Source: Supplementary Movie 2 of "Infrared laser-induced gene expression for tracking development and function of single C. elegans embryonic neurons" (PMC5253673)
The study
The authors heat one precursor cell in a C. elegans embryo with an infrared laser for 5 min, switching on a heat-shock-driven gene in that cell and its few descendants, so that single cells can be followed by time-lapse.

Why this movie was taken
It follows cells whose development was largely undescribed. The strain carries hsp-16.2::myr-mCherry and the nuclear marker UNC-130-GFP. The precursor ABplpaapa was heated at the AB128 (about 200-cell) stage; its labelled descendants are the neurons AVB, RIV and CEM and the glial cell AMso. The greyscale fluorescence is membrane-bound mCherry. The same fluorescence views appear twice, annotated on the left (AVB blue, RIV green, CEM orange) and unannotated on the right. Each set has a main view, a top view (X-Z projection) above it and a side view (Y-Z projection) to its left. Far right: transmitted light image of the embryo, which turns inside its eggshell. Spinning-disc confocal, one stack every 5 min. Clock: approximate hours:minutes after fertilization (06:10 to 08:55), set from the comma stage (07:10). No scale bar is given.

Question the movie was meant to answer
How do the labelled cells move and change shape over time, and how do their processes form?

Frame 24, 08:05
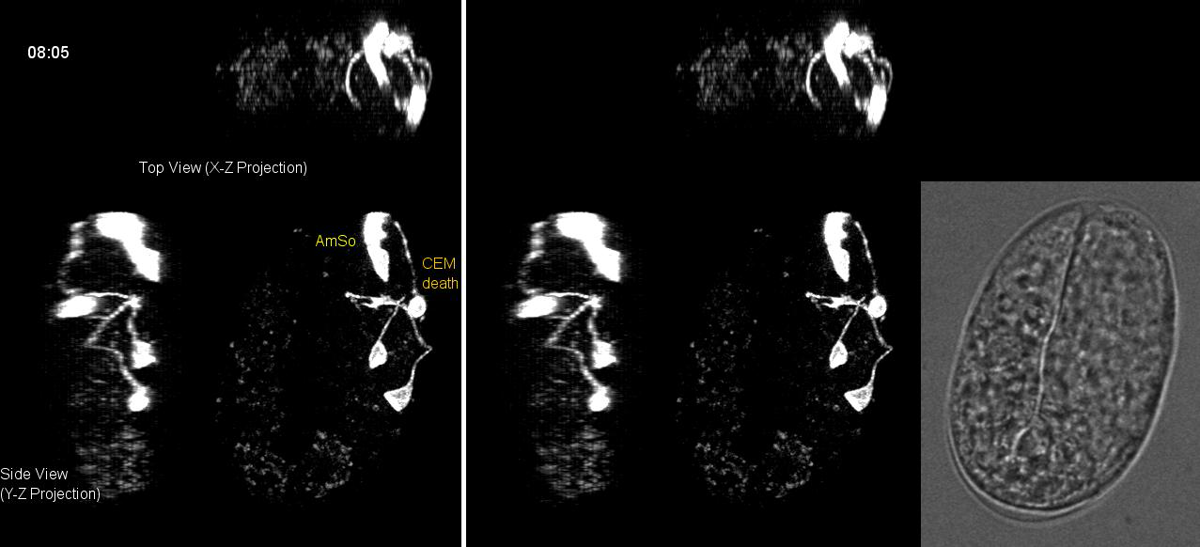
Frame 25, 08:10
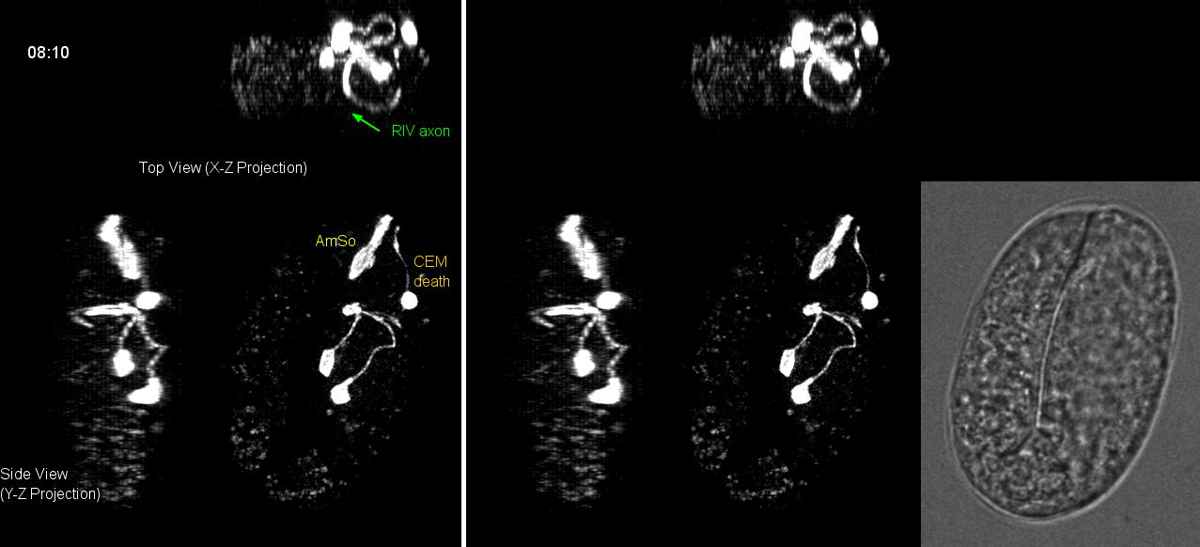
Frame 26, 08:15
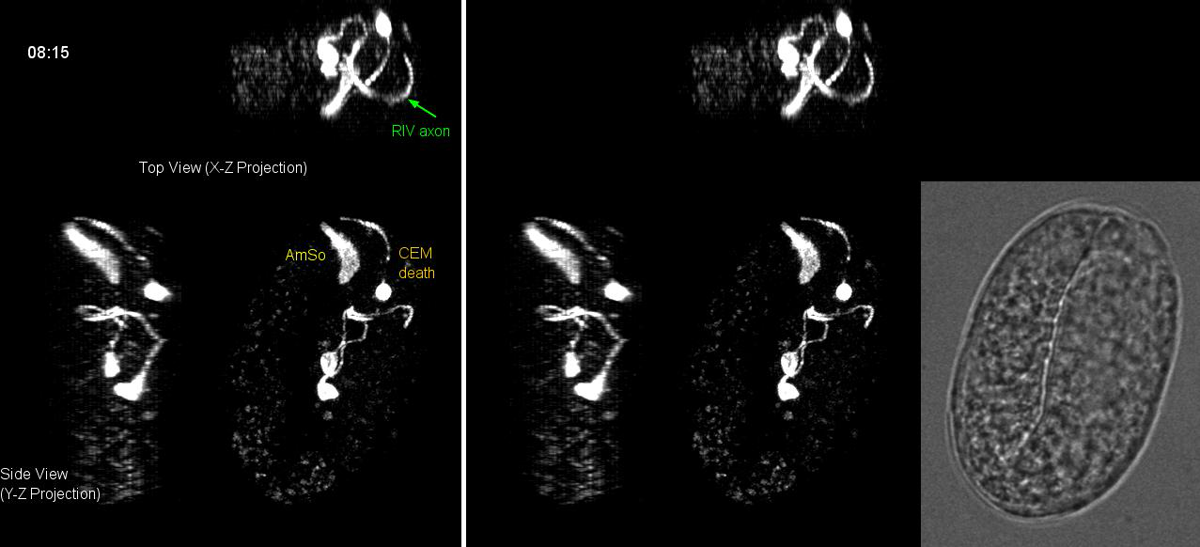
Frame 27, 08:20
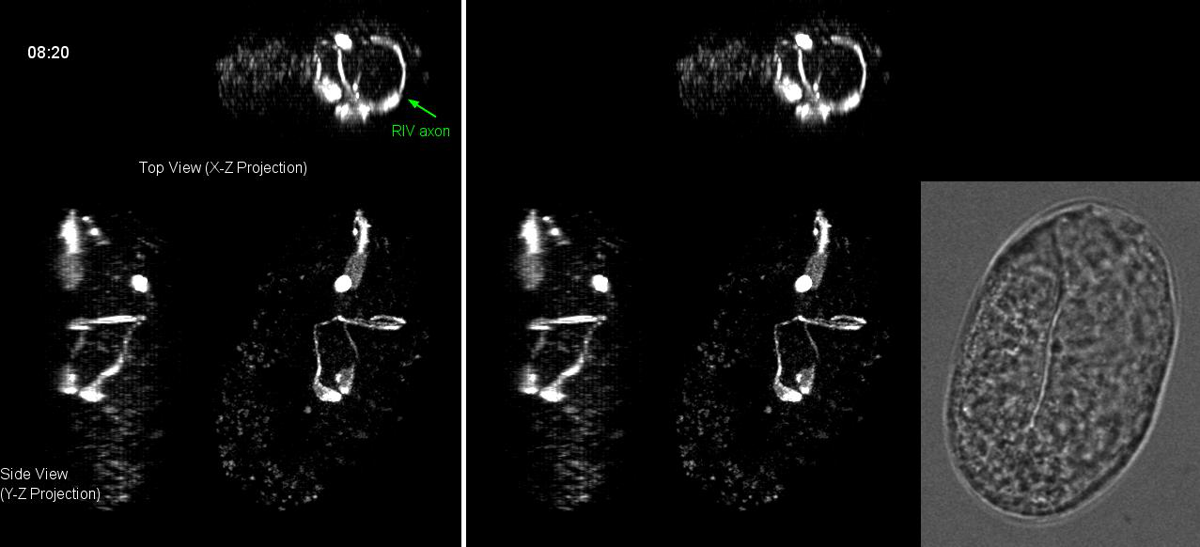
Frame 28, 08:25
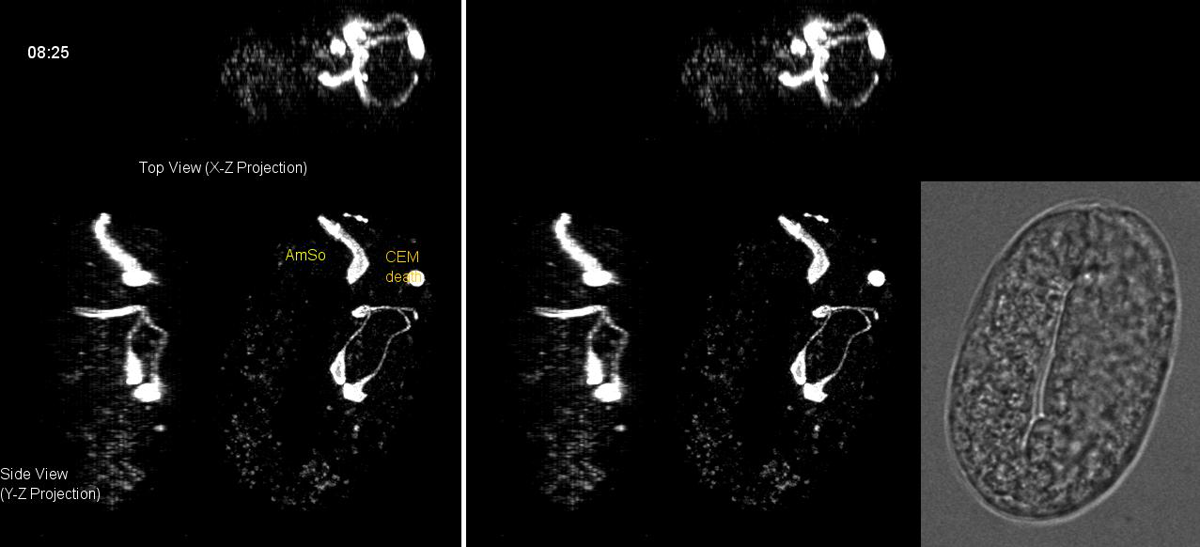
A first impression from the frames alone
CEM dies in compartments: soma rounds, the dendrite breaks near the soma first, and the distal piece beads and shrinks toward the nose. Seen: the soma has a bright rim at 08:05 and is a ball by 08:10. The dendrite is faintest next to the soma at 08:10 and gapped there at 08:15. The distal arch is a short row of beads by 08:25 and about two swellings from 08:30, still near the nose, while its relative AMso stays whole. Established (from memory): later work describes compartmentalized cell elimination in CEM and the tail-spike cell, with soma, proximal process and distal process removed in different ways. This movie would be an early, timed live record in one cell. Inference: the shortening distal piece may be retracting toward an anchored tip rather than dissolving in place. The display contrast change at 08:05 can hide thin links.

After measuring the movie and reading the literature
A dying worm neuron comes apart in pieces
In the one doomed head neuron filmed, the cell body becomes a ball, the dendrite breaks beside it and the near part disappears within about 15 minutes, leaving a short piece at the nose, which matches a piece-by-piece death already reported for this cell type.

This rests on one CEM neuron in one embryo, and nothing here tests the cause of its death. In hermaphrodite worms CEM neurons are born and then die. This one grows a dendrite that reaches the nose beside its glial relative AMso, then dies while its relatives AMso, AVB and RIV carry on.

Most of the first reader's account holds. The soma is a spindle until 07:55 and a compact ball from 08:10. The dendrite is attached in both stacks at 08:05 and 08:10 and broken in all five traced stacks from 08:15. At 08:15 the gap lies beside the soma while most of the arch is bright. At 08:20 the main view is blocked, but the side view shows beads only near the nose. From 08:25 to 08:40 a piece 24-30 pixels long, about 4 micrometres, remains there.

One detail fails. At 08:10 the dendrite is dimmest in its middle, not next to the soma. The slight soma rim at 08:05 is close to saturation, and the remnant does not keep shortening after 08:25.

The change in display at 08:05, which the Methods explain, does not produce the gap. Healthy AVB or RIV shafts have at most 2 pixels below threshold in six of seven stacks and 6 in the last; the CEM gap is 13 pixels at 08:15 and 20-37 later. Beading is weak evidence, since healthy axons look beaded in the last stacks. The last three frames are copies, so the record stops at 08:40.

Whether the distal piece retracts is undecided. Its area rises, and its larger spot faces the soma, but until the streaked last stack it shows only about half to two thirds of the earlier arch's summed signal. The images are saturated projections of a rolling embryo. Loss of the near part alone would also explain what is seen.

The source paper reports that CEM grows a dendrite before dying and marks the round soma in Figure 3f; I found no description of the dismantling. Later papers state that compartmentalized cell elimination occurs in CEM, with a rounding soma, a proximal segment lost first and a retracting distal segment. The original 2018 report could not be opened. The other two movies contain no CEM.

So the dismantling is real and most likely the known programme, recognised here by shape only. What remains is a dated example in one cell.

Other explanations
1. Ordinary apoptosis in which twitching or elongation tears a weakened dendrite: about 12%. For: twitching begins around 470 min (07:50), shortly before the break, and the dimmest stretch at 08:10 is mid-dendrite. Against: CCE is reported in this cell type; neighbouring thin axons survive the same movements.
2. Display artefact hiding an intact thin link: about 4%. For: contrast change at 08:05, explained by cut exposure and raised laser. Against: the link is visible at 08:05-08:10 in the new display; healthy shafts are continuous in 6 of 7 stacks and nearly so in the seventh.
3. Motion between slices: about 2%. For: smearing at 08:30 and 08:40. Against: gap in 5 of 5 traced stacks at different poses.
4. Distal spots belong to AMso or other debris: under 2%. Against: they lie where the arch was at 08:10-08:15 and where the side view shows beads at 08:20. Continuity is judged across 5 min gaps, so not proven.
5. Heat or light damage: about 2%. Against: three relatives from the same heated precursor survive, and CEM death in hermaphrodites is normal (stated in the source paper). The embryo's sex is inferred from the death itself.

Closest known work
Nearest opened: PMC11996554 (passages read): states that CCE was described in both the tail-spike cell and the sex-specific CEM neurons; soma rounds, proximal segment beads and fragments, distal segment retracts into itself. Same cell type and order; its passages describe the tail-spike cell in detail, not CEM.
PMC12132283 (opened): also names CEM; for the tail-spike cell gives a nick at the soma-process junction, then proximal beading, and a distal node.
PMC12808754 (opened): tail-spike cell; severing at the junction, proximal part cleared first, distal node.
PMC12068719 (opened): three segments of the tail-spike cell and the CEM neurons die in different ways.
PMC5876135 (Ghose et al. 2018, the original report): could not be opened.
PMC5253673 (source, 2017): earlier record, not described as compartmental.
Left as new: only the 5 min timing in a single CEM. Whether the 2018 paper already has it could not be checked.

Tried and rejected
08:45-08:55 as further time points: rejected, copies. Summed brightness as a test of retraction: rejected, saturated display with unknown scaling, and the values before 08:40 lean against conservation. Beading as evidence of degeneration: rejected, healthy axons look beaded at 08:35-08:40. Specks in the gap as proximal debris: not distinguishable from background specks. My earlier statement that thinning begins beside the soma: withdrawn, the profile puts it mid-dendrite. Full 3D tracing: not done, AMso hides the dendrite in most side views. ASI sister as comparison: no process.

